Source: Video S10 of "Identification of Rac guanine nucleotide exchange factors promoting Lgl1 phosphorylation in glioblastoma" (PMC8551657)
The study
The authors use CRISPR/Cas9 to knock out PREX1, a Rac guanine nucleotide exchange factor that responds to PI 3-kinase signalling, in glioblastoma cells isolated from patients. They test what this does to phosphorylation of the polarity protein Lgl1, and to cell shape, movement and differentiation.

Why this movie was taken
It shows clone 18, a PREX1-knockout clone of PriGO9A cells, which come from a second patient. Video S9 shows the parental PriGO9A cells for comparison. Live cells on laminin-coated dishes at 37 °C are filmed by phase contrast with a 10× objective; there is no fluorescent marker. Single panel, greyscale, with no clock or scale bar in the frames shown. The methods give one image every 10 min for 90 min in total, but the file holds about 23 distinct frames, which does not fit, so the true interval and duration are unsure.

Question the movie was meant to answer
What shape do PriGO9A cells lacking PREX1 have, what protrusions do they make, and how do they move, compared with parental cells?

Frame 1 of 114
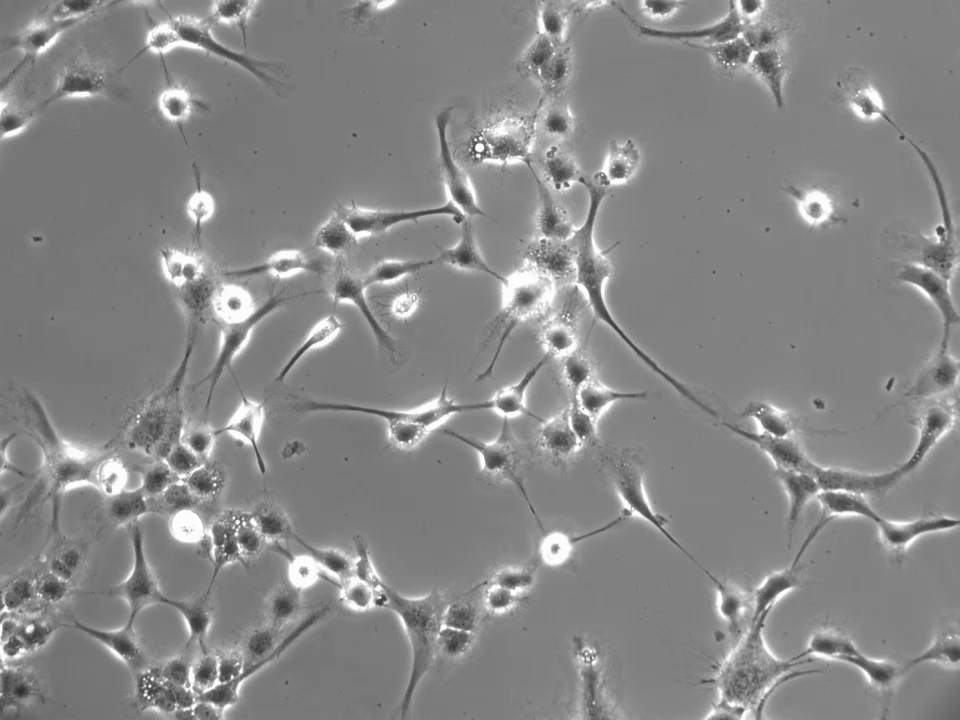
These are patient-derived glioblastoma cells attached to laminin, probably through integrins, and carrying a PREX1 knockout. PREX1 normally couples PI 3-kinase signalling to Rac: it loads Rac with GTP, and active Rac drives branched actin assembly that pushes out broad lamellipodia. In earlier work, knocking PREX1 down slowed PriGO9A cells and reduced their invasion (PMC5352422). The authors also test whether it affects phosphorylation, and so inactivation, of the polarity protein Lgl1. The movie therefore asks how the cells spread, extend protrusions and move when this input is missing; other Rac exchange factors may still supply some Rac activity.

The population is mixed. Many cells are spindle-shaped or multipolar, with small bodies and processes several cell-lengths long, often reaching neighbours and linking them into strands. Some processes end in thin, ruffled fans, and a few bodies, such as the granular cell in the upper centre, also carry a faint broad veil, so these cells can still build lamellae both at process tips and beside the body. Other cells pack into compact islands, and a few are broad, flat and granular. Phase-bright round cells are weakly spread; some may be in mitosis, others detaching or dying. One small rounded cell bears radiating spikes, either filopodia or retraction fibres. A single frame cannot show whether processes are extending or being left behind, nor, without the parental cells, which traits come from losing PREX1.

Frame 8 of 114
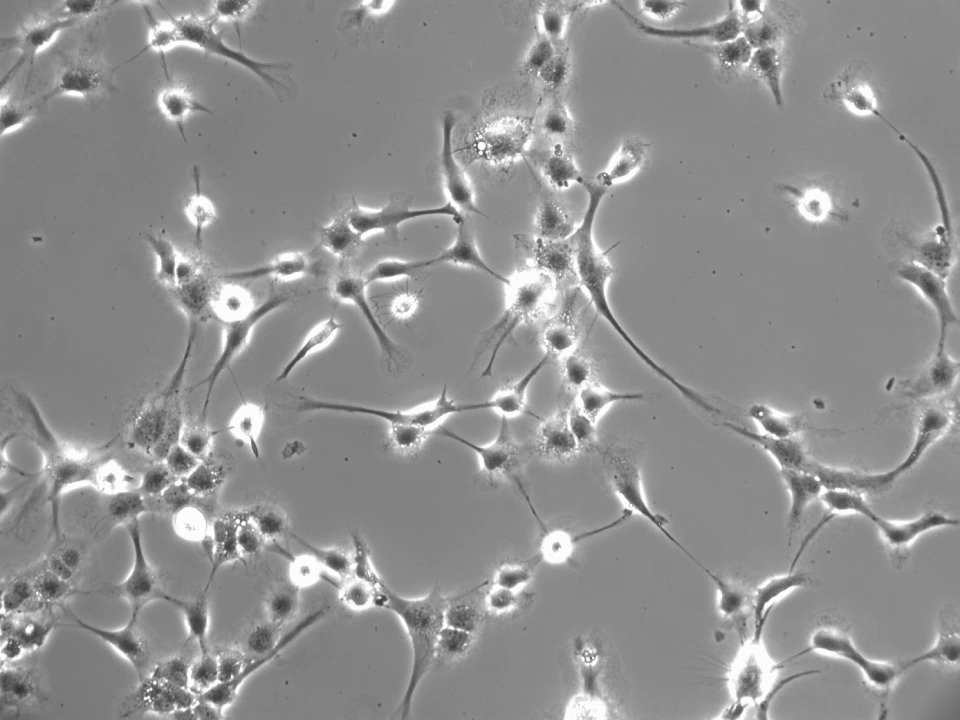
The most dramatic response is contraction: the broad, granular flat cell near the lower-right strands pulls its sheet inward within a single imaging step, becoming a thick, phase-bright spindle with fine fibres radiating from it. These are probably retraction fibres, left where laminin adhesions held while the edge withdrew, which makes that reading more likely for the spiky round cell too. Actomyosin contraction, likely driven by Rho and ROCK, could do this, either as mitotic rounding or as ordinary loss of spreading; no division is visible yet. The pointed, triangular cell right of the left cluster also pulls in and becomes rounder. A bright round body appears at the lower edge, but it is cut off there, so either a flat cell rounded or a rounded one entered from outside.

The reverse happens in the left cluster, where two small, bright, rounded cells flatten and one gains a short process. They could be daughters respreading after division, but the division was not seen.

Most long processes and strands, including the longest, barely shift, so bodies change shape faster than the network moves. Respreading shows that cells without PREX1 can still flatten and protrude.

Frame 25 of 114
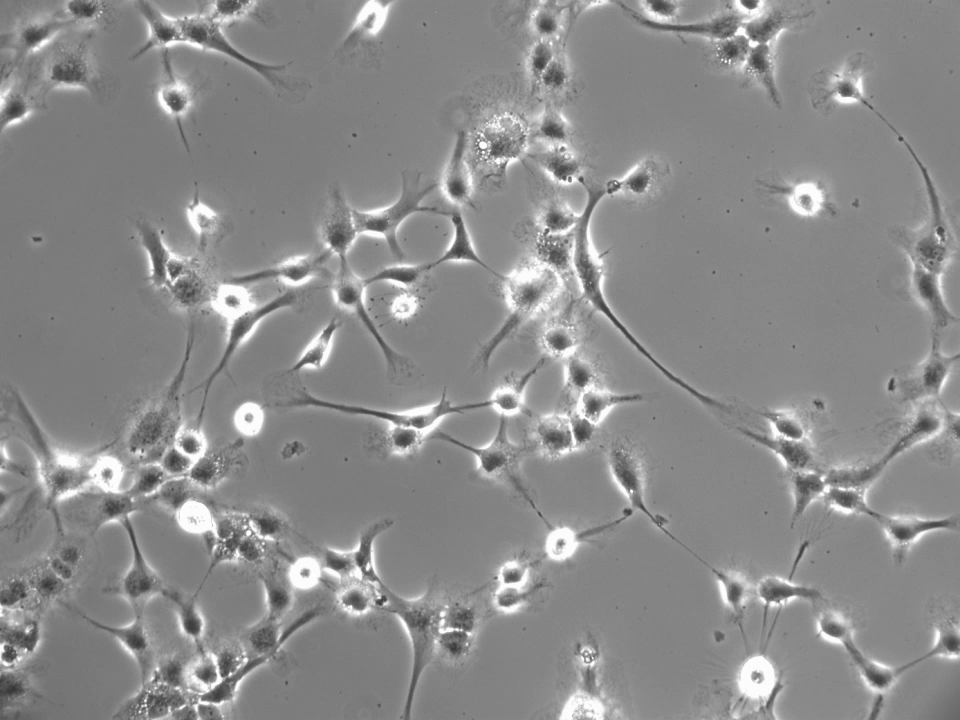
The contracting flat cell near the lower-right strands has completed its rounding: its thick spindle becomes a compact, bright sphere, still tethered by fine straight fibres to the laminin and apparently to the neighbour above. Anchors that stay in place around a spherical body favour mitotic rounding; in other cells, detachment also leaves retraction fibres, but their tips slip (PMC10165398). Cortical actomyosin tension and swelling pressure probably round the cell, but no cleavage is visible. The bright cell right of the left cluster draws in the last of its pointed process and becomes round, with fewer tethers, so mitosis or loss of adhesion both fit.

Elsewhere cells spread. The granular cell in the upper centre flattens and regains a broad, thin skirt, and the bright cell atop the long central process darkens as it spreads. The long horizontal process widens its tip into a thin fan while its shaft stays put. In the upper-centre network, a spindle cell rebuilds its shape: veils break out along its single long process, which thins, and the cell becomes multipolar, with a branched lamella above and a new branch growing down toward a neighbour. Actin-driven protrusion therefore persists without PREX1, at tips and along shafts, probably through other Rac exchange factors.

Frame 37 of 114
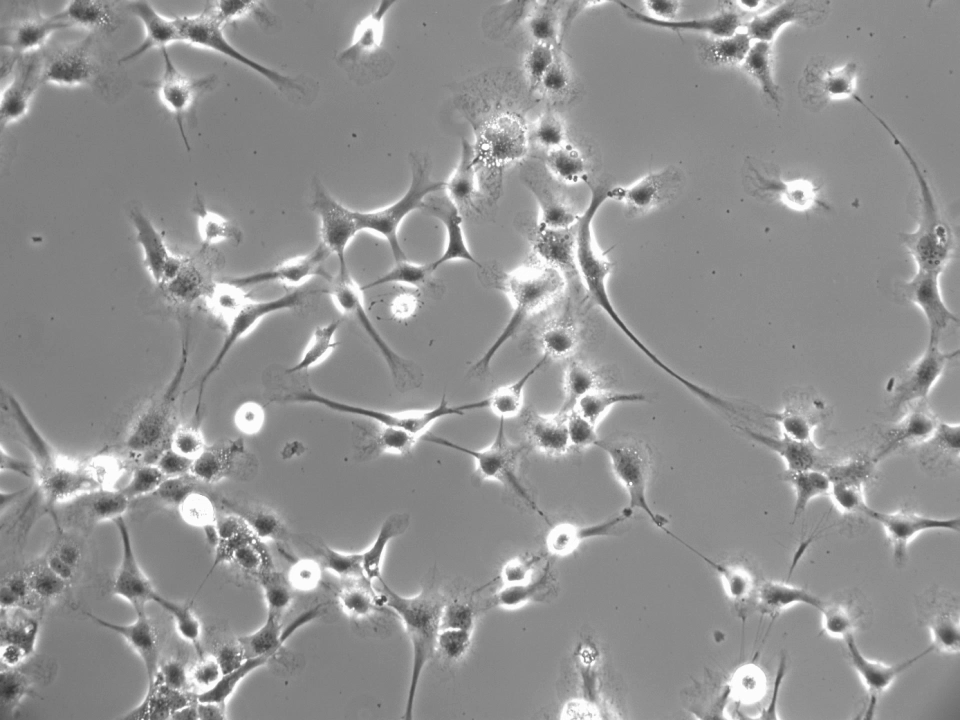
Broad, thin lamellae now dominate the activity. The isolated bright cell fans out on one side, and the cell above the long central process enlarges its fan away from that process. A cell at the right edge of the left cluster pushes a veil over bare laminin, and the granular cell's skirt also widens. Arp2/3-driven actin assembly, probably fed by remaining Rac activators, would explain this. Most bodies move little, so protrusion outpaces net migration; traction may be weak, or neighbours and rear adhesions may hold the cells back.

In the upper-centre network, a multipolar cell lengthens a branch to the spindle cell below, helping close a ring of cells, while the adjoining triangular cell shortens its thin process toward the bright cell. Contacts are therefore being remodelled as some processes grow and others withdraw.

The tethered sphere near the lower-right strands stays round without cleaving, so mitosis remains possible but unconfirmed.

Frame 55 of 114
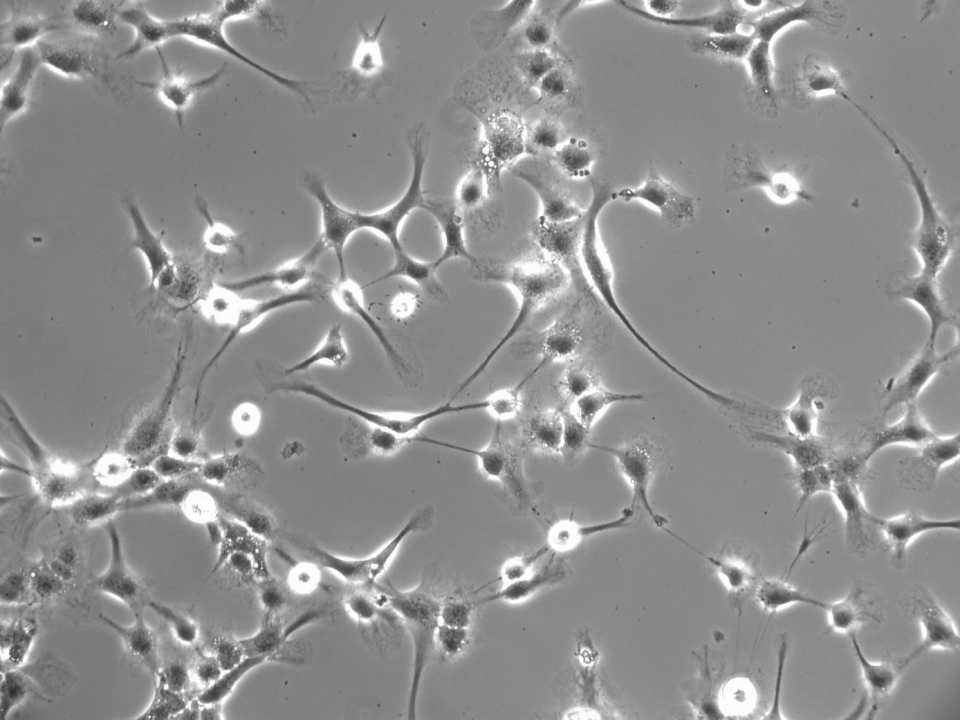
Cells now turn protrusion into new contacts and some movement. The bright cell at the upper end of the central chain lengthens its slender process as the shaft thins, until the tip appears to meet the spindle cell of the long horizontal strand. At its other end it fans out toward the triangular ring cell, whose outward process has shortened. Phase contrast cannot show whether either contact is a junction or only overlap.

The isolated fan-bearing cell shifts its body a little over half its own diameter toward its fan, and the bright cell near the upper edge also advances fan-first, drawing its trailing process into short spikes. So protrusion can pull a body along, which qualifies my view that it outpaces migration. These cells have few neighbours, so contacts probably help restrain the others.

In the left cluster, a small cell that had partly rounded flattens back among its neighbours without dividing, so rounding here can be a reversible loss of spreading. The phase-bright sphere beside it was already round and stays so. The tethered sphere still shows no cleavage; prolonged mitosis or failing adhesion both remain possible.

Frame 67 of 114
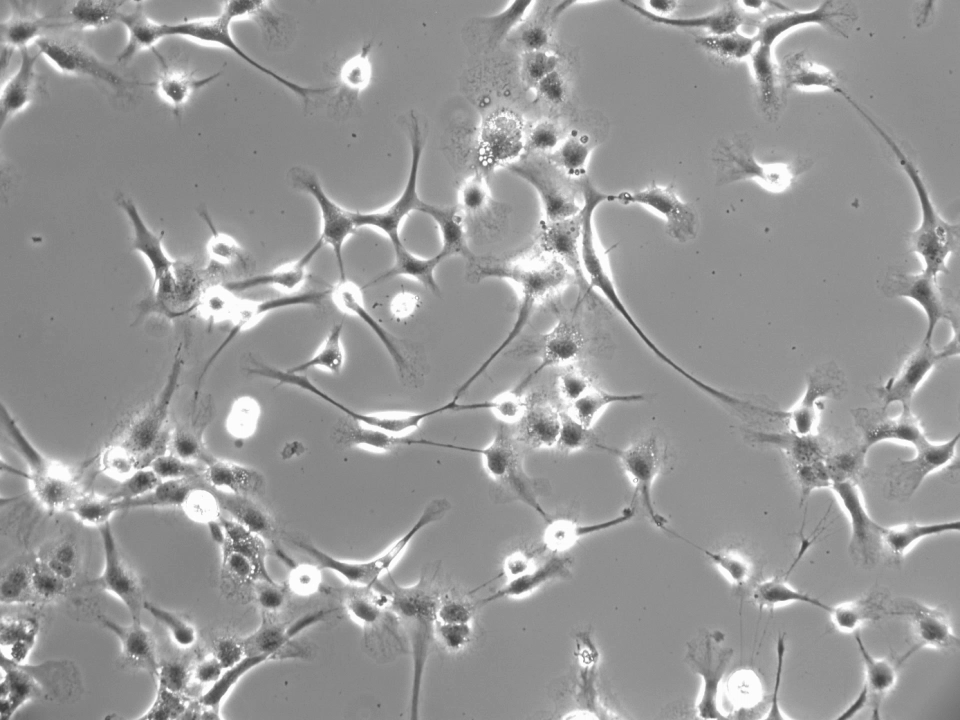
The round cell just right of the left cluster, which earlier drew in its pointed process, now divides: it lengthens slightly, then pinches into two joined lobes. This settles its rounding as mitotic. An actomyosin ring at the midzone, directed by RhoA, is probably cutting it in two, so cells without PREX1 can at least begin cytokinesis. The lobes have not yet separated or respread.

Not every round cell follows it. The phase-bright sphere in the left cluster dims a little but stays round and undivided, and the tethered sphere also stays undivided, so mitosis, weak adhesion or poor health remain open for both.

Protrusion continues. The long horizontal process gives up its broad fan for a few narrow prongs, while the upper-left spindle cell's process extends until it appears to meet the fan of a bright cell that has spread toward it. The isolated fan-bearing cell again moves fan-first and shortens its rear process, supporting the idea that unattached cells can turn lamellar protrusion into movement.

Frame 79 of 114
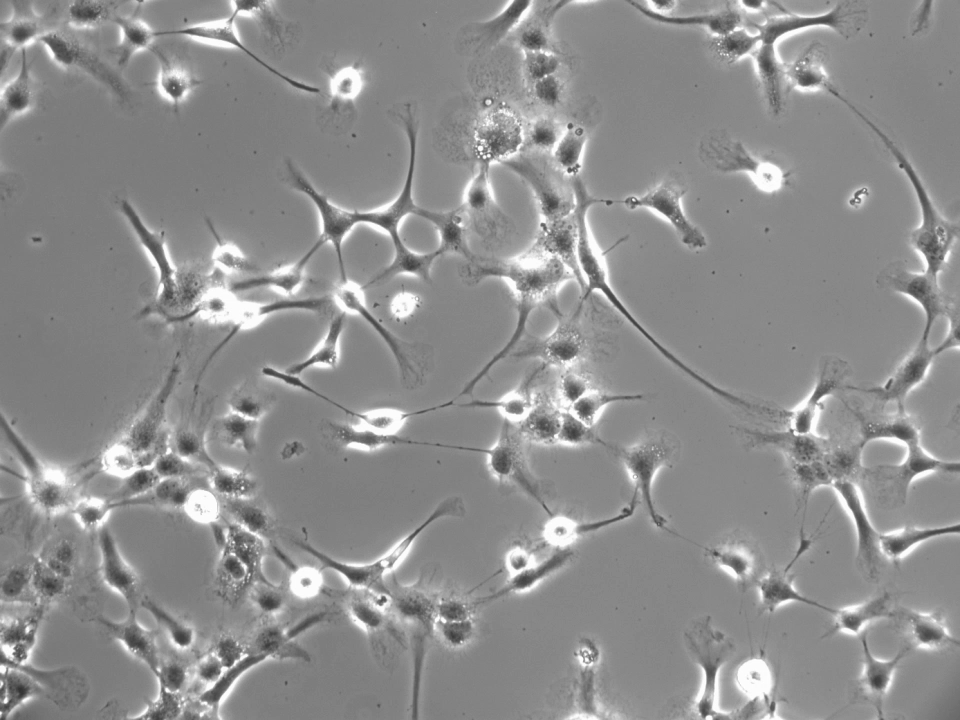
The division now completes its visible split: the two joined lobes became two flattened daughters with separate dark nuclei within a few frames, lying side by side with a bright boundary between them. Cells without PREX1 can therefore divide and quickly restore adhesion to laminin, although a thin midbody bridge could still link this pair.

Elsewhere several protrusions reverse. The long horizontal process folds its pronged tip into a dark, blunt club and shortens while its body thickens and its opposite strand thins. The upper-left spindle cell also withdraws its process from the bright cell's fan, so that contact was brief. The cell right of the upper-centre cluster collapses its fan into a similar blunt tip. Local loss of Rac activity with Rho-driven contraction could explain this; contact repulsion is possible only where neighbours met.

The isolated cell keeps a broad fan and edges toward it, so retraction is local rather than culture-wide. The tethered sphere remains undivided.

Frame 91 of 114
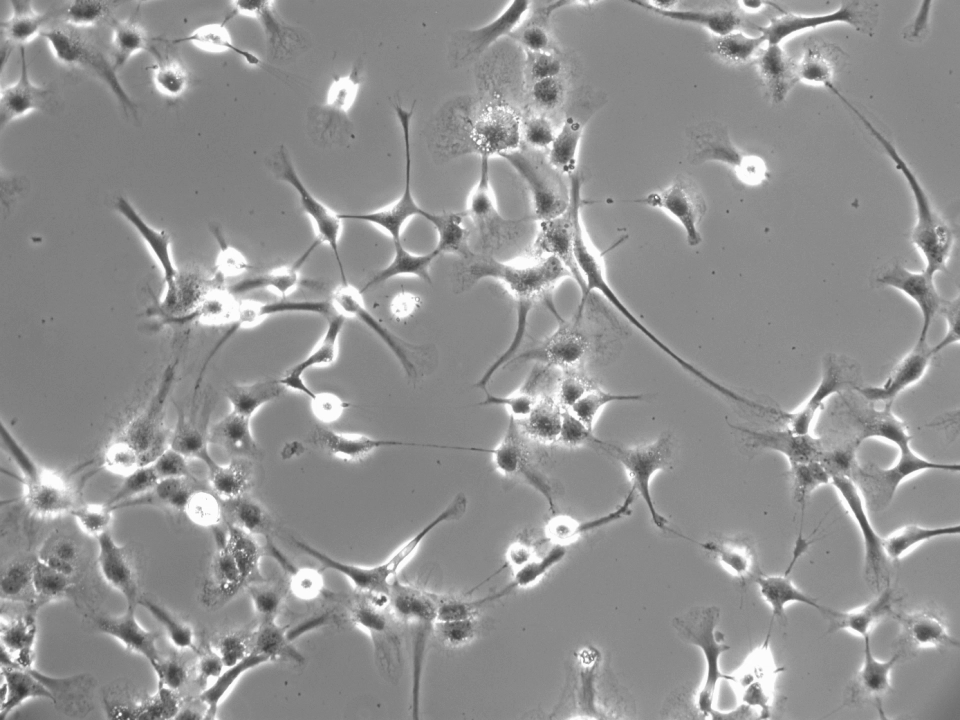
Contraction and loss of a distal anchor now move a cell body. The strand cell bearing the long horizontal process loses its connection toward the central cluster: that strand breaks or peels away, leaving a thin beaded remnant. The body rounds quickly, then is drawn toward its still-anchored blunt process, probably by actomyosin tension acting against uneven adhesion. So this cell moves without a leading fan, unlike the isolated cell, which still creeps fan-first. The upper-left spindle cell likewise shortens its process and thickens its body.

In the ring network, the cell with the upward process, the one that grew the downward branch earlier and is now triangular, narrows its link to its left-hand neighbour to a thin strand, and its upward process thins as its fan collapses, so tension seems to reshape contacts without breaking them. Protrusion persists: the granular cell keeps a wide veil, and one recent daughter spreads until it appears to reach the blunt process.

The tethered sphere finally divides, after staying round much longer than it took to cleave. It becomes lobed, then resolves into three bodies, each with its own dark nucleus-like centre and separated by bright borders. This is most simply a three-way division with early respreading, probably from a multipolar spindle, as cancer cells with extra centrosomes can form (PMC6422193). The spindle itself is not visible, and nothing here ties the event to losing PREX1.

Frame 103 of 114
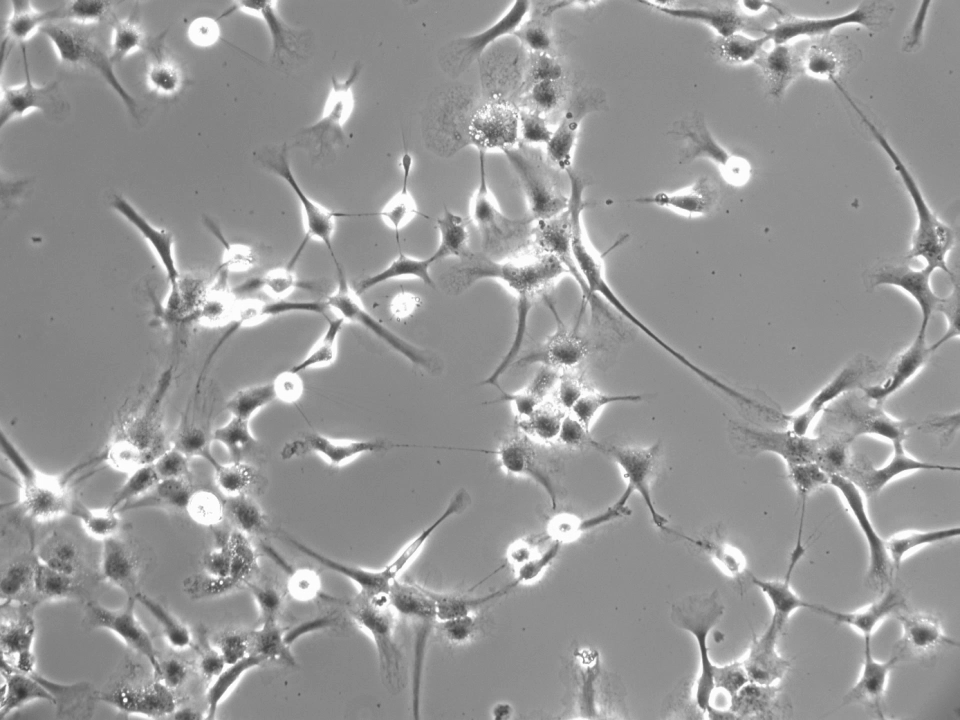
Contraction and adhesion loss now reshape the ring network. The triangular cell collapses the tip of its upward process into a small dark bulb, then draws it in most quickly late in the interval, leaving hair-like fibres, probably still stuck to laminin. Its body thickens and brightens, its remaining links thin, and its strand to the right-hand ring cell appears to break, so tension can sever this contact as well as reshape it. The former strand cell, already round, pulls in abruptly to its blunt anchor, absorbs that process and then stays put as a sphere. The upper-left spindle cell also rounds, trailing a fibre. Neither shows cleavage, so mitotic entry and adhesion loss both fit.

The three bodies from the formerly tethered sphere flatten into darker, granular cells whose bright borders meet at one point, each with its own nucleus. This makes death unlikely and supports a three-way division followed by respreading, so even this abnormal-looking division is followed by renewed adhesion.

The isolated cell continues fan-first. The cell trailing a beaded thread from the long central process absorbs its old blunt tip and builds a new lamella facing the isolated cell, so protrusion persists alongside contraction and can be re-aimed.

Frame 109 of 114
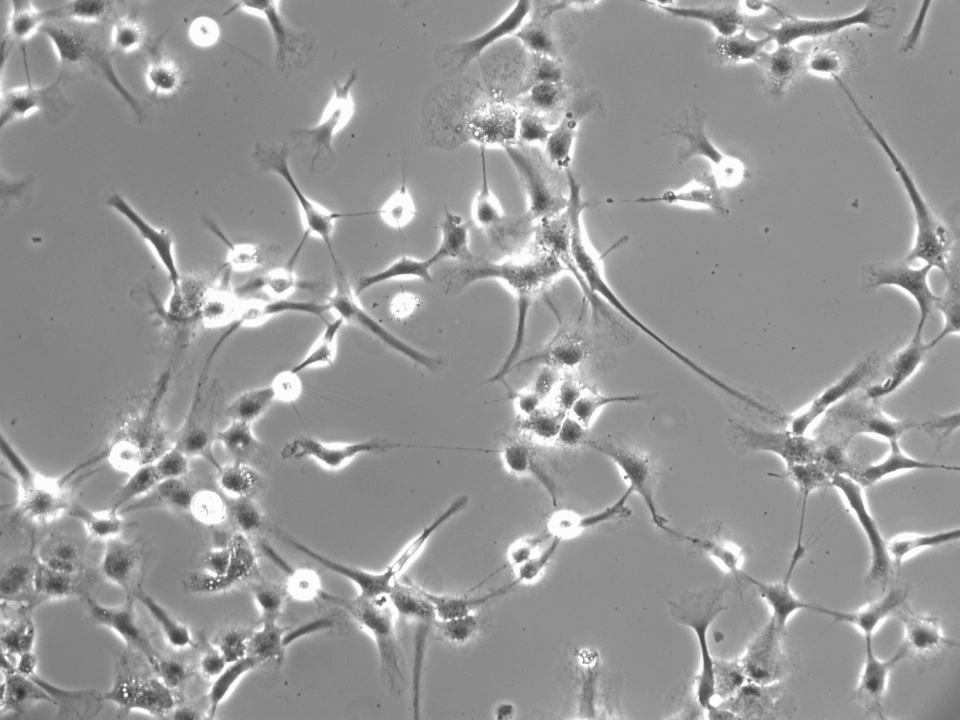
The triangular ring cell now finishes withdrawing its upward process. The dark terminal bulb is gone, apparently absorbed into the body, which has become compact and bright while hair-like fibres still mark the old path. Actomyosin tension probably reeled in the cytoplasm as the distal adhesions failed, leaving membrane stuck to laminin. Its link to the left-hand multipolar cell holds but the downward one is very faint, so rounding is not total detachment. No furrow is visible, and mitotic entry remains only a possibility.

Two migrating cells now meet. The cell trailing a beaded thread from the long central process pushes forward until its front appears to touch the round body of the isolated fan-bearing cell, which is still moving fan-first. The front of the trailing-thread cell becomes narrower and ragged while its rear stretches thin, so the contact may be disrupting its lamella, although overlap would look similar. The bright cell near the upper edge spreads a jagged veil downward, again showing protrusion without PREX1.

The trailing-fibre sphere at upper left stays round, and most long processes barely change.

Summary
These PREX1-knockout glioblastoma cells form a network anchored to laminin and held under tension. Protrusion, probably Rac- and Arp2/3-driven, competes with actomyosin contraction, and adhesions decide whether a process, body or contact gives way. The file holds 19 distinct images, each repeated about six times, which is 90 min at 5-min steps or 3 h at 10-min steps, so times are given as frame numbers.

At frame 1, spindle and multipolar cells formed strands between compact islands. By frame 25 a broad flat cell had rounded, leaving straight tethers, while others spread thin veils. Between 25 and 67 fans enlarged, processes lengthened and a ring of cells closed. One round cell pinched at 67 and became two flattened daughters by 79. The tethered sphere, round from 13 to 79, became lobed at 85 and resolved by 91 into three bodies that flattened by 103–109, most simply a three-way division.

From 79 contraction became more conspicuous: the long horizontal process blunted, and its cell lost its opposite strand and rounded by 91, reaching its anchor by 103. A ring cell lost one link by 103 and rounded by 109, opening the ring. The longest central process persisted throughout.

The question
The movie answers partly. Cells lacking PREX1 are mostly spindle-shaped or multipolar with long processes, alongside clustered, broad flat and rounded cells (frames 1, 67, 109). They make slender processes, terminal fans and broad lamellae (25, 67, 91), so PREX1 is not essential for lamellar protrusion. Most networked cells remodel more than they travel. The isolated fan-bearing cell moves nearly straight, fan-first, about three body diameters over the movie, whereas the strand cell is pulled toward an anchor (85–103).

The parental movie (S9) shows the same long processes, fans, islands and round cells, so these are not unique to the knockout. The difference is activity: local cell texture shifts about half as far per image in clone 18 as in parental cells (mean 2.2 against 4.4 pixels). A second PREX1-knockout clone, clone 4, is similarly slow without doxycycline (2.7) and faster when PREX1 is re-expressed (4.2). This agrees with slower PriGO9A cells after PREX1 knockdown (PMC5352422). Each value comes from one field, mixes shape change with travel and assumes equal intervals, so it supports slower movement without giving a speed.

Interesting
First, contacts may restrain migration: the isolated cell travels while most networked cells stay near their neighbours. Confidence is moderate, from very few cells. Tracking cells at several densities, or cutting single links by laser, would test this.

Second, rounding has several outcomes. One cell divided in two, one probably in three after a longer round phase, a small partly rounded cell flattened undivided, and some left-cluster spheres stayed round throughout. Cancer cells with extra centrosomes can divide several ways (PMC6422193); whether PREX1 loss matters is unknown. Confidence is high that outcomes differ, moderate for three-way division. Histone, tubulin and membrane reporters with a death dye, in parental and rescued cells, would test it.

Third, network tension may retract processes and reposition bodies: after its strand failed, one cell moved toward its remaining anchor, and the ring cell left fine fibres as it rounded. Confidence is moderate, since mitotic entry could also cause the rounding. Laser cutting, traction microscopy and ROCK or myosin inhibition would test it.

